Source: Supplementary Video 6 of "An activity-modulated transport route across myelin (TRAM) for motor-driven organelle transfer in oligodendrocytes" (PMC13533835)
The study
The authors use live imaging, electron microscopy and mouse mutants to ask whether organelles in the cytoplasmic spaces of established myelin sheaths (inner and outer tongues at the innermost and outermost edges of the wrap, and paranodal loops at the sheath ends) are static remnants of development or serve a function.

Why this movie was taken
It belongs to the basic description of peroxisomes in myelin in mouse embryonic spinal cord-derived myelinating cultures (neurons plus glia), apparently without drug treatment. Oligodendrocyte peroxisomes carry mEos2-PTS1 (green); tdTomato fills the cytoplasm of some oligodendrocytes, including their sheaths (it appears to be the grey/white signal here; the colours are not stated for this file). It is a zoom of the paranodal region of one sheath, apparently cropped from Video 5. By the general methods, frames were taken every 10 s over 10 min at ×63; the exact timing of this clip is not given. No clock or scale bar is evident in the first and last frames. The bright green strip at the right border is unexplained.

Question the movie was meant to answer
Do peroxisomes in this part of the myelin sheath change position over time, and if so, along what path?

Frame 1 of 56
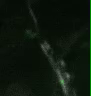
This is the end of a myelin sheath, a flattened extension of an oligodendrocyte wrapped around an axon. Compaction squeezes cytoplasm out of most of the wrap, leaving it in the inner and outer tongues and in the paranodal loops, which coil around the axon at the sheath end. These spaces form a narrow route back to the cell body and are known from other work to contain microtubules. PEX5 imports PTS1-tagged proteins into the peroxisome matrix, so mEos2-PTS1 marks organelles that break down very-long-chain fatty acids, handle peroxide and start plasmalogen synthesis, all relevant to a lipid-rich membrane far from the soma. The movie asks whether such a peroxisome is parked or travels, and by what path.

Here the cytoplasmic label, apparently tdTomato, fills a continuous strand along one side of the sheath, widening at a blunt tip that is probably the paranodal end. Patches along the opposite side may be further cytoplasmic pockets of the same sheath. One distinct peroxisome, or a tight cluster below resolution, lies in the strand, set back from the tip. That places it in a cytoplasmic channel, though inner and outer tongue cannot be told apart. A single frame cannot show whether it is tethered or in transit.

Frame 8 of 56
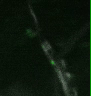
The peroxisome is not parked: it travels along the strand toward the blunt sheath tip, covering about half the distance to it, while the strand and neighbouring cytoplasmic pockets hold their places. The organelle is therefore moving within the sheath rather than being carried by drift. It advances from frame 4, pauses between frames 6 and 7, then makes its largest single-frame step just before now; the first three frames nearly repeat one another, so its stillness there is less certain. This stop-and-go, one-way movement on the line of the cytoplasmic strand suggests motor-driven runs on microtubules broken by pauses, although so few steps cannot exclude diffusion confined to a narrow channel. Without knowing microtubule polarity here, kinesin and dynein cannot be told apart.

A second, fainter PTS1 spot at the edge of the tip stays put from frame 5 on, probably another peroxisome held near the paranodal loops. It was probably there already: weak PTS1 signal comes up across the whole field over the same first frames, which looks like an effect of video encoding and says nothing about new matrix import.

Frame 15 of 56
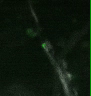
The peroxisome completes its run to the sheath end, then probably travels around the axon inside the paranodal loops. It has nearly reached the tip by frame 9 and is gone from view in frames 10 to 12, when only the faint resident spot remains at the tip's edge. That spot brightens only slightly, to less than half of what the two signals give when they later join, so the traveller has probably not simply stopped beside it. By frame 13 a second PTS1 spot appears across the tip, at its far end, and by frame 14 the two signals lie together as one brighter patch, which persists in frame 15.

Leaving focus and returning on another part of the tip is what a helical cytoplasmic channel would produce: the organelle passes above or below the imaged plane as the loop winds round the axon. Its identity across the gap is inferred, and a different peroxisome could have emerged. The joined signal is probably close apposition below resolution, since mature mammalian peroxisomes do not appear to fuse as mitochondria do (PMC9221819).

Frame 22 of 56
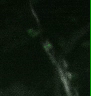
The peroxisomes stay within the sheath end, and one probably keeps moving around the axon in the paranodal loops rather than turning back along the strand. The joined PTS1 signal at the tip's edge dims in frames 16 and 17, is bright again in frame 19, then fades. By frame 22 it has resolved into two spots, one still at that edge and the other partway across the tip, with weak signal between them. No peroxisome appears in the strand meanwhile.

This separation runs across the sheath, as a loop wound around the axon would require, and supports the earlier reading that two organelles lay together without fusing. The route is still inferred: brightening and dimming fit an organelle passing through the focal plane, but small focus shifts could do the same, and a second peroxisome could simply have come into view. An elongated peroxisome, or one dividing, would also give a linked pair.

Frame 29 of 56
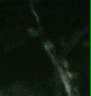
The mobile peroxisome probably stays within the paranodal loops, shifting across the sheath end rather than leaving it. The separation seen in frame 22 was brief: by frame 23 the PTS1 signals lie together again as a short, bright streak at the edge where the resident spot sits. In frames 24 and 25 essentially only that edge spot remains. By frame 27 a second spot has appeared at the opposite flank, and the pair stays there, dim, through frame 29, with no peroxisome seen in the strand.

This repeats the earlier sequence of meeting at one edge, loss of one signal and reappearance across the tip. A loop coiled around the axon would give this pattern, since one optical section cuts it at two opposite sides and misses the arcs above and below. The single spot in frame 25 makes a permanently linked pair less likely. Still, shuttling back and forth, or different peroxisomes entering focus, would look similar.

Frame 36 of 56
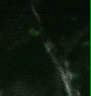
The mobile peroxisome probably pauses at the far flank of the sheath end, then crosses back to the mouth of the strand in a single frame interval. From frame 29 to 35 the two PTS1 spots stay on opposite flanks of the tip, the far one brightest in frames 34 and 35. In frame 36 the far spot is gone, and the signal on the strand side has lengthened from the resident's edge to where the strand begins.

The organelle thus dwells and then jumps, as it did on the way in. A brief motor-driven run through a paranodal loop would explain this, and the new position, slightly back from the tip, may be the start of a return along the strand. One frame cannot establish that. The resident could have shifted while the far spot left focus, and the cytoplasmic pockets farther back also change slightly in appearance, which a small focus shift would explain.

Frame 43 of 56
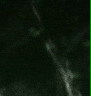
No peroxisome is seen leaving along the strand after the move to the strand mouth; instead the PTS1 signal at the sheath end fades. The bright point at the strand mouth is lost by frame 37, leaving weaker signal at the tip's edge with a dim extension behind it, and by frames 41 to 43 only a faint trace remains. This loss includes the resident spot, which had held its place at the edge since early in the movie, so both organelles are now essentially out of view.

One or both have probably moved into a part of a paranodal loop above or below the imaged plane. Bleaching of the whole field is a poor explanation, because the faint PTS1 signal beside the cytoplasmic pockets farther back persists. The tdTomato in the tip itself stays about as bright from frame 36 to 43, so a large loss of focus there is unlikely, although a small shift could still hide so small an organelle, and the small pocket alongside the strand does fade. Loss of signal here therefore cannot be read as peroxisome loss or export of its matrix protein.

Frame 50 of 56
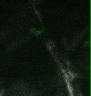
A peroxisome now leaves the sheath end and travels back along the strand, away from the tip. In frame 44 an elongated PTS1 signal appears just behind the tip on the flank opposite the strand, and in frame 45 it is a compact spot. By frame 46 faint signal has reached the strand, and by frame 47 a clear spot lies there, roughly halfway back to the wider cytoplasmic region. It pauses through frame 48, steps again by frame 49 and then barely advances. No PTS1 spot is left at the tip after it goes.

This is probably the earlier traveller, which would mean that the same organelle entered the paranodal region and left it, but its track is broken by the loss from view. Because the resident spot is also missing, the departing organelle could instead be the resident. The crossing between flanks would fit a channel winding around the axon. The fast run and pauses again favour motor transport; reversal could come from switching between opposing motors or between microtubules of opposite polarity. Paranodal entry would then be a visit rather than permanent docking.

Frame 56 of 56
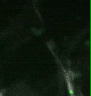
The peroxisome keeps moving away from the sheath end, now advancing in fairly regular steps instead of one jump. It shifts only slightly to frame 51, where its signal lengthens along the strand, then passes the cytoplasmic pockets and enters the thicker, tdTomato-rich strand by frame 54. Several successive steps in one direction, while the faint PTS1 patch beside the pockets stays put, are harder to explain by diffusion and favour motor transport on microtubules.

A second peroxisome comes into view farther back in the same strand at frame 51, at the edge of the imaged area, and shifts only slightly toward the tip. It has moved in rather than formed there: the wider movie of this sheath shows it just outside this field beforehand. By frame 55 one bright spot remains near its position and persists. That spot is at least as bright as the two before they met, which fits two organelles lying together below resolution better than the traveller having left focus. Fusion is not shown.

The movie therefore shows peroxisomes changing position along the sheath's cytoplasmic channel in both directions. A complete round trip by a single organelle, and its winding route through the loops, remain inferred.

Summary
Compact myelin leaves narrow cytoplasmic channels that link the sheath's far end to the oligodendrocyte soma. This movie shows peroxisomes using one. Times use a 10 s interval, which the clock on the wider movie of the same sheath supports from frame 4 on.

A peroxisome marked by mEos2-PTS1 moves along the tdTomato-filled strand in bursts and nearly reaches the sheath end by frame 9 (about 80 s). From frames 10 to 36 (about 1.5–6 min), PTS1 spots meet, separate and disappear across the probable paranodal loops, while a fainter spot mostly stays at one edge; by frame 43 both have almost gone from view. From frame 44 a peroxisome leaves the tip, and by frame 54 (about 9 min) it enters the thicker strand farther back, where another peroxisome has moved into view. One bright spot remains at the end, probably the two together.

Runs broken by pauses favour motors on microtubules, though neither is labelled. In other mammalian cells kinesin and dynein carry peroxisomes on microtubules (PMC5888202), but most peroxisome movements are short-range (PMC6284566), so long runs like these are the less common kind. Peroxisomes could thereby bring lipid and peroxide metabolism temporarily to the paranode, but no function was measured here.

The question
The movie answers partly. Peroxisomes clearly change position: one advances along the strand toward the tip in frames 1–9, and one travels back along it in frames 46–54, while the sheath as a whole only drifts slowly. The path along the strand is therefore well supported in both directions.

The path within the sheath end is not. Spots on opposite flanks in frames 22, 27–29 and 34–35, with losses from view between, and an exit from the flank opposite the strand in frames 44–45, fit a channel winding around the axon, but one focal plane cannot show this. Identity is broken in frames 10–12 and around frame 43, and the resident spot is also gone when a peroxisome leaves, so either could be the one departing. A single round trip is probable, not proven. Inner and outer tongue cannot be distinguished.

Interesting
1. Peroxisomes differ in mobility: one spot stays near the tip's edge for about 5 min while another travels, then it too fades. It could be tethered to membrane or cytoskeleton and later released. I am moderately sure of the difference, less of its cause. Photoconverting single peroxisomes and tracking them in fast three-dimensional stacks, with labelled microtubules, would test it.

2. PTS1 signals repeatedly come together (frames 14–15, 23 and 55). This could reflect brief contacts, shared stopping sites or chance crowding in a narrow channel. The meetings are fairly clear at this resolution; contact is a guess. Super-resolution imaging or correlative electron microscopy, compared with randomised tracks, could distinguish these.

3. The cytoplasmic pockets beside the strand look separate early but partly joined to it by frames 43–56, and the strand near the tip looks thinner. The channels may remodel within minutes. I have low confidence: tdTomato dims by about a third at the tip and in the process beyond it too, but brightens in the thicker strand, which a slow tilt or focus change would produce. Volumetric tdTomato imaging with a membrane marker, plus photobleaching to test continuity, would settle it.

